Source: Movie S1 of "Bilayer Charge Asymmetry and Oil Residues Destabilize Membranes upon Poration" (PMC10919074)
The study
The authors use giant unilamellar vesicles (GUVs), cell-free model membranes, to study how an unequal distribution of charged lipid between the two leaflets affects membrane stability. One way they try to create such asymmetry is to make the pH outside the vesicle different from the pH inside.

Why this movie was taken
To follow one vesicle while its outer solution is exchanged. The GUV is POPC/POPG 8:2 (POPG is anionic) with 1 mol % NBD-PG, electroformed in 200 mM sucrose at pH 7 and held in a dead-end side channel of a microfluidic device, shielded from flow. Single panel: phase contrast (grey) overlaid with confocal fluorescence of NBD-PG, which marks the membrane (green). The exchange is probably from pH 7 to pH 3 outside; the caption does not state the direction, and a second movie has the same caption. The printed clock runs from 00:00 to 03:52, apparently min:s; 91 frames, about 2.6 s apart if evenly spaced. No scale bar.

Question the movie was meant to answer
Does the vesicle's shape or membrane change during the exchange of the outer solution, and if so how, when and where?

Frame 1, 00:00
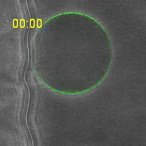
The vesicle is a cell-free model membrane: one fluid bilayer of mostly zwitterionic POPC with about a fifth anionic POPG, enclosing sucrose solution. Its shape depends on how much area the membrane has for the trapped volume, which osmotic balance sets, and on any mismatch between its leaflets. Lipids diffuse rapidly within a leaflet but generally cross between leaflets slowly, so a change confined to the outer leaflet can persist as a preference to curve. In the side channel, new solution should arrive mainly by diffusion. If it is acidic, protons would neutralise some outer PG phosphates, weakening headgroup repulsion and possibly favouring inward bending. The test is whether this deforms, tubulates or ruptures the membrane, or whether the vesicle simply tolerates it.

At the start, the vesicle is intact and near-spherical beside what is probably the channel wall. NBD-PG traces a thin, smooth contour without resolvable undulations, suggesting little spare area, and the lumen shows no buds, tubes or inner vesicles. The slightly darker interior and surrounding halo fit trapped sucrose of higher refractive index than the outside. NBD-PG looks dimmer along the flanks, probably from polarised excitation of oriented dye, plus wall optics, rather than lipid domains, which this fluid mixture is not expected to form.

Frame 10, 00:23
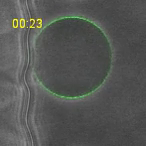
The vesicle is carried a short way along the wall but keeps its size and near-spherical shape, so its membrane shows no visible response yet. It shifts by roughly a twentieth of its diameter while the wall stays put. Most of that movement comes in the first 10 s, and then it slows. A weak residual flow or pressure settling in the side channel is a likely cause, suggesting the shielding is good but not perfect.

The unchanged diameter means no detectable net water has crossed the bilayer, and NBD-PG still traces a smooth, unbroken contour with no buds or tubes. Either little of the new solution has diffused in, or any outer-leaflet change is too small to bend this apparently taut membrane; the frames cannot tell these apart because nothing reports local pH. The flanks remain the dimmer parts of the NBD-PG ring, consistent with the optical explanation.

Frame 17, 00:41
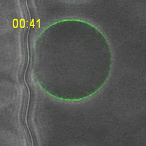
The vesicle still tolerates whatever outer solution has reached it. It drifts a further few hundredths of its diameter along the wall, in small steps, and its size stays the same within the blur of the contour. With no measurable swelling or shrinkage, the two solutions remain close to osmotic balance. NBD-PG still outlines a smooth, closed membrane, and no buds, tubes or fluctuations appear. If the outer leaflet has begun to protonate, the resulting preference to curve has not visibly overcome the tension and limited spare area of this near-spherical membrane.

The side facing the wall looks flatter and blurrier than the free side, as it did before, so light contact or distortion by the wall is likelier than a new pH response. From about 00:36 a pale, blurred object edges into view behind the vesicle's trailing side; it is probably a neighbouring vesicle carried by the same weak flow, which would support fluid drift over active deformation.

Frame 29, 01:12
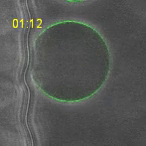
The membrane still shows no resolvable response after more than a minute; the vesicle is only being carried. It moves about 2% of its diameter along the wall, and its free flank shifts a similar distance toward the wall, while the diameter along the wall stays the same within the blur. With no clear swelling or shrinkage, osmotic balance still holds, and NBD-PG traces a smooth, closed contour without buds, tubes or undulations.

The pale object is now confirmed as a second vesicle: its NBD-PG-labelled edge comes into view from about 00:46 and advances slowly in the same direction, supporting a shared weak flow. The followed vesicle's wall-facing side looks slightly more angular, probably because it is nudged closer to the wall or seen through its distorting edge; a pH-driven change in curvature should not be confined there. Either outer-leaflet protonation remains slight, or this apparently taut bilayer has too little spare area to express it.

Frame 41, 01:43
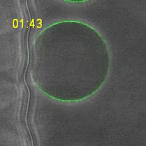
The vesicle's outline still shows no response at 1:43, but the lumen gives a first, very brief signal. At 1:38 and 1:40 a small compact speck lies well inside the lumen on the wall-facing side, clear of the contour; it is gone at 1:43. It could be a scrap of labelled lipid, or a thin inward tube cut across by the focal plane. With no visible link to the membrane and only two frames, it does not count as a bud or tube.

The vesicle's drift has all but stopped. It ends within about 1% of its diameter of where it was at 1:12, after only slight back-and-forth motion along the wall, and the neighbouring vesicle's edge also stays close to its earlier position. The weak flow that carried them has probably died down, leaving diffusion to bring in most new solution.

The vesicle keeps its diameter within the blur, so no net water movement is detectable. NBD-PG still traces a smooth, closed ring, and the angular wall-facing side has not spread, which favours the wall over a pH-driven change. A slow or weak acidification and a tolerant, apparently taut bilayer both remain possible, because neither outside pH nor PG protonation is reported here.

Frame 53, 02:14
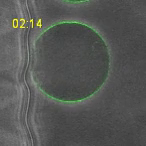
Faint, thin structures now recur in the lumen while the vesicle's outline stays the same. A short line lies deep in the lumen at 1:50 to 1:53, with an NBD-PG tint, and is replaced by a speck nearby at 1:55; a curved structure then lies just inside the free flank at 2:14 and is still partly visible at 2:16. Signals this strong do not appear in the solution around the vesicle, so something inside probably produces them, although each lasts only a frame or two. They could be thin inward membrane tubes crossing the focal plane, or loose labelled lipid. Inward tubes would fit an outer leaflet that shrinks its preferred area as protons neutralise PG. A mismatch present from the start would also do: fresh electroformed PC/PG vesicles can hold excess PG outside and grow inward nanotubes when deflated (PMC6081385).

The vesicle otherwise keeps its diameter and closed NBD-PG contour, so there is no detectable swelling or rupture. Any tubes would so far take up too little area to alter the sphere. Slow drift has resumed: the vesicle moves about 1% of its diameter along the wall and its neighbour slightly more, so the flow had not fully stopped as I suggested.

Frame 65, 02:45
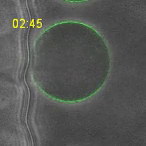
The vesicle remains a closed, near-spherical bilayer at 2:45, while small signals in its lumen become more frequent without resolving into tubes. Specks lie inside the free flank from 2:21, at changing positions, and again at 2:42 and 2:45. A short NBD-PG streak sits in the upper lumen, just beneath the trailing membrane, and stays at nearly the same place from 2:34 to 2:39. Thin, flexible tubes passing in and out of the confocal plane would give such brief, shifting signals; small labelled lipid debris inside would too. I see no signal joined to the contour. In the companion movie, a vesicle of the same composition carries inward tubes that NBD-PG shows as long, bright filaments; nothing here is comparable, so tubulation remains a guess.

If tubes are forming, they store very little area: the diameter is unchanged within the blur, and the outline shows no undulations. The lack of size change over this interval also argues against detectable net water flow. The vesicle is almost stationary and its neighbour backs off slightly, so the residual flow is weak and uneven rather than steadily one-way.

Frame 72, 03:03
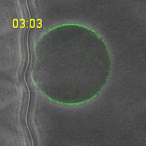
The outer membrane still holds its near-spherical shape, but faint structures in the lumen keep recurring, making thin inward tubes somewhat more plausible. Short traces appear in the upper lumen and near the free flank around 2:47, and a longer faint curved line lies in the upper lumen at 2:55, then fades; only weak specks remain near the free flank at 3:03. That would fit flexible tubes crossing the focal plane, and pure noise is less likely to draw a smooth line. No tube is seen joining the contour, and mobile lipid debris remains possible. Their link to PG protonation is a guess.

The diameter is unchanged within the blur, so any tubes hold little area and no net water flow is detectable. The vesicle edges back slightly, then moves about 4% of its diameter along the wall in its original direction after 2:58. Its neighbour withdraws the opposite way, fading at 2:58 and out of view by 3:00, just as the followed vesicle starts to move. The two separate, so my shared, uniform flow was too simple: a local change in flow, or in the neighbour's depth, may be responsible.

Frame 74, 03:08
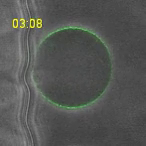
The membrane still holds its shape, while the vesicle is now being carried faster than at most earlier times. It moves about 4% of its diameter along the wall in 5 s, with the larger step after 3:05, and about 2% away from the wall at its free flank. The diameter along the wall does not change measurably and NBD-PG still traces a smooth, closed contour, so a brief pulse of residual flow or a pressure change is likelier than active deformation or net water flow.

As the vesicle moves, the angular upper part of its wall-facing side looks rounder, which supports wall contact or optics over pH-driven curvature. The faint lumen signals remain unproven as tubes: a diffuse patch appears inside the upper wall-facing flank at 3:05 and 3:08, but no tube is resolved. The tiny speck near the free flank appears to stay put relative to the wall instead of travelling with the vesicle, so I would not count this speck as evidence of tubulation.

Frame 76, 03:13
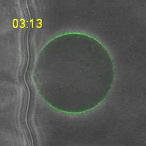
The vesicle is being swept along the wall faster, while its membrane stays closed and near-spherical. It travels about 7% of its diameter in 5 s, spread over both steps, and its free flank moves about 3% away from the wall. Its diameter along the wall is unchanged within the blur, so no net water flow is detectable. Stronger residual flow or a pressure shift probably carries it; active deformation would not move the whole contour together.

As the vesicle moves outward, its upper wall-facing side becomes rounder, again favouring wall contact or optics for the earlier angularity. A small step in the NBD-PG ring there at 3:10 is gone by 3:13; motion during scanning probably explains it better than a membrane defect.

The diffuse lumen patch has disappeared. A short streak just beneath the trailing membrane and faint mottling deeper inside are new at 3:13. They could be inward tubes, but appear in one frame without a visible connection to the membrane, so tubulation remains unproven.

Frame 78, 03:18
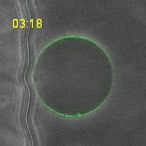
The membrane now shows its best candidate so far for a local inward deformation. By 3:16, a small NBD-PG-rich spot sits on the leading side of the vesicle and projects slightly into the lumen. At 3:18 it remains at nearly the same place on the contour although the vesicle has moved, so it probably belongs to the membrane and is not noise. It could be a tiny inward bud or the base of a tube, as expected if protonation reduces the outer leaflet's preferred area, but attached lipid debris or a short tube caught by the focal plane would look similar.

The vesicle otherwise stays closed and near-spherical, and its diameter along the wall is unchanged within the blur. It is carried about another 4–5% of its diameter along the wall, more slowly than before, while its free flank shifts back toward the wall. The streak beneath the trailing membrane has gone, so it adds no support for tubulation.

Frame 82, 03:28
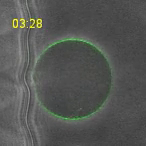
The membrane now gives its strongest, though still indirect, evidence for a thin inward tube. The NBD-PG-rich spot on the leading side remains recognisable at 3:21 and again at 3:26, at nearly the same place on the contour. Just above it in the lumen, a faint trace appears at 3:23, about 16% of the vesicle diameter from the contour, and sharpens into a short streak by 3:26, at about 13%. At 3:28 it is a compact, bright spot with a faint tail tilting the other way, at about 12%. A flexible tube swinging through the confocal plane from a base at the spot would behave like this. A loose labelled fragment could also rotate and settle this way, and I see no continuous link to the membrane. If it is a tube, lower preferred area in a protonated outer leaflet could drive it, but that cause is a guess.

The vesicle stays closed and near-spherical with no measurable size change, so any tube uses little area and net water flow is undetectable. Its drift along the wall slows to about 3–4% of its diameter over 10 s.

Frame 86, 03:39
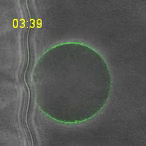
The candidate inward tube is lost from view, but a small NBD-PG-rich spot is again attached to the leading membrane. At 3:31 a weaker short trace still lies in the lumen about 12% of the vesicle diameter from the contour, close to its earlier depth. It is gone at 3:34 and 3:36, and by 3:39 a distinct spot sits on the contour below that place, bulging slightly inward. A flexible tube leaving the confocal plane, or collapsing back against the membrane, would fit this order; a labelled fragment settling there would too. With no visible connection, tubulation and its link to PG protonation remain guesses.

Any such structure is still rare and small, because the bilayer as a whole stays closed, smooth and near-spherical, with diameter unchanged within the blur and no detectable net water flow. The vesicle drifts about 4–5% of its diameter along the wall in fairly even steps, as expected for passive transport by residual flow.

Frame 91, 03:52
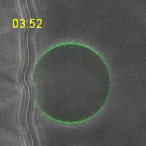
The membrane ends the recording as it began, closed, smooth and near-spherical, and the candidate inward structure does not develop. The NBD-PG-rich spot on the leading membrane weakens by 3:41 and cannot be made out from 3:44 onward; no tube or bud replaces it by 3:52. It may have moved along the fluid membrane out of the confocal plane, or have been a labelled fragment that detached. Either way, a strong curvature preference should have produced more structures over time, so inward tubulation stays unproven.

The vesicle's drift along the wall nearly stops, at about 1% of its diameter, while its free flank shifts slightly toward the wall. The diameter is steady over this interval. Averaged over many frames, however, the contour is about 1% smaller than at the start, a slow narrowing mostly complete by 2:45. A slight loss of water would free a little membrane area, but the ring also grows a little blurrier and dimmer, so a shift away from the vesicle's widest plane is at least as likely.

Over nearly four minutes this bilayer therefore tolerates the exchange without visible rupture or lasting deformation. Only partial PG protonation, or too little spare area, could explain this, but local pH and exchange completeness remain unknown.

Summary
The vesicle is a closed fluid bilayer whose shape depends on membrane area, trapped volume and any mismatch between its leaflets. Acid outside could neutralise PG in the outer leaflet alone and favour inward bending. Over 3:52 the bilayer stays closed and near-spherical. Its apparent size falls slowly by about 1%, mostly before 2:45; a small loss of water or a shift in focal depth could explain this, so net water flow is small or absent. The dark rim and bright halo persist, which argues against gross loss of trapped sucrose. From about 1:38 faint, brief specks and lines appear in the lumen, stronger than any seen in the surrounding solution. Between 3:16 and 3:39 an NBD-PG-rich spot is seen intermittently at one place on the leading membrane, with a nearby streak from 3:23 to 3:31. These could be thin inward tubes or labelled debris; no connection is seen, and the spot and streak are gone from 3:44. The main visible change is transport: the vesicle drifts almost 40% of its diameter along the wall, fastest from about 3:05 to 3:18, probably carried by weak residual flow.

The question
The movie answers partly. For overall shape and integrity the answer is clear: this vesicle shows no lasting deformation, sustained tubulation or visible rupture, as 00:00, 01:12, 03:03 and 03:52 show. The flattened wall-facing side at 01:12 and 03:03 rounds by 03:18 as the vesicle moves, so contact or wall optics explain it better than pH. The main candidate local change is the small inward-projecting spot at 03:18, gone by the end; it is unproven. The companion movie, with the same caption, shows what a clear case looks like: that vesicle starts with long, bright NBD-PG tubes, later fluctuates strongly, and ends round with no tubes in its lumen and a bud-like body attached outside. Such structures would have been seen here. The movie cannot say whether the membrane withstands pH asymmetry, because the direction, local pH, completeness of exchange and leaflet charge are not reported, and it follows one vesicle.

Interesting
First, the NBD-PG-rich spot and nearby streak might be a short-lived inward tube that retracts because tension in a taut membrane opposes it. My confidence is low; a labelled fragment fits as well. A tube need not mean protonation, because fresh electroformed PC/PG vesicles can already hold more PG outside and tubulate inward when deflated (PMC6081385). Fast z-stacks could show a neck, and bleaching the streak would test whether lipid refills it from the membrane. Comparing deflated vesicles, fresh and rested for a day, at constant pH would separate the two causes.

Second, the neighbouring vesicle, visible at 01:12, backs out of view by 03:00 just as the followed vesicle moves off the other way. Local flow probably differs even in the shielded channel; moderately sure. Tracer beads would map it, and a pH-sensitive dye outside would show when acid arrives.

Third, the NBD-PG ring stays dim at the flanks as the vesicle moves, and the companion vesicle's ring is dim along the same image axis although its wall runs differently. Polarised excitation is therefore much likelier than lipid domains; fairly sure. Rotating the polarisation should move the dim zones, while a domain should stay with the membrane.

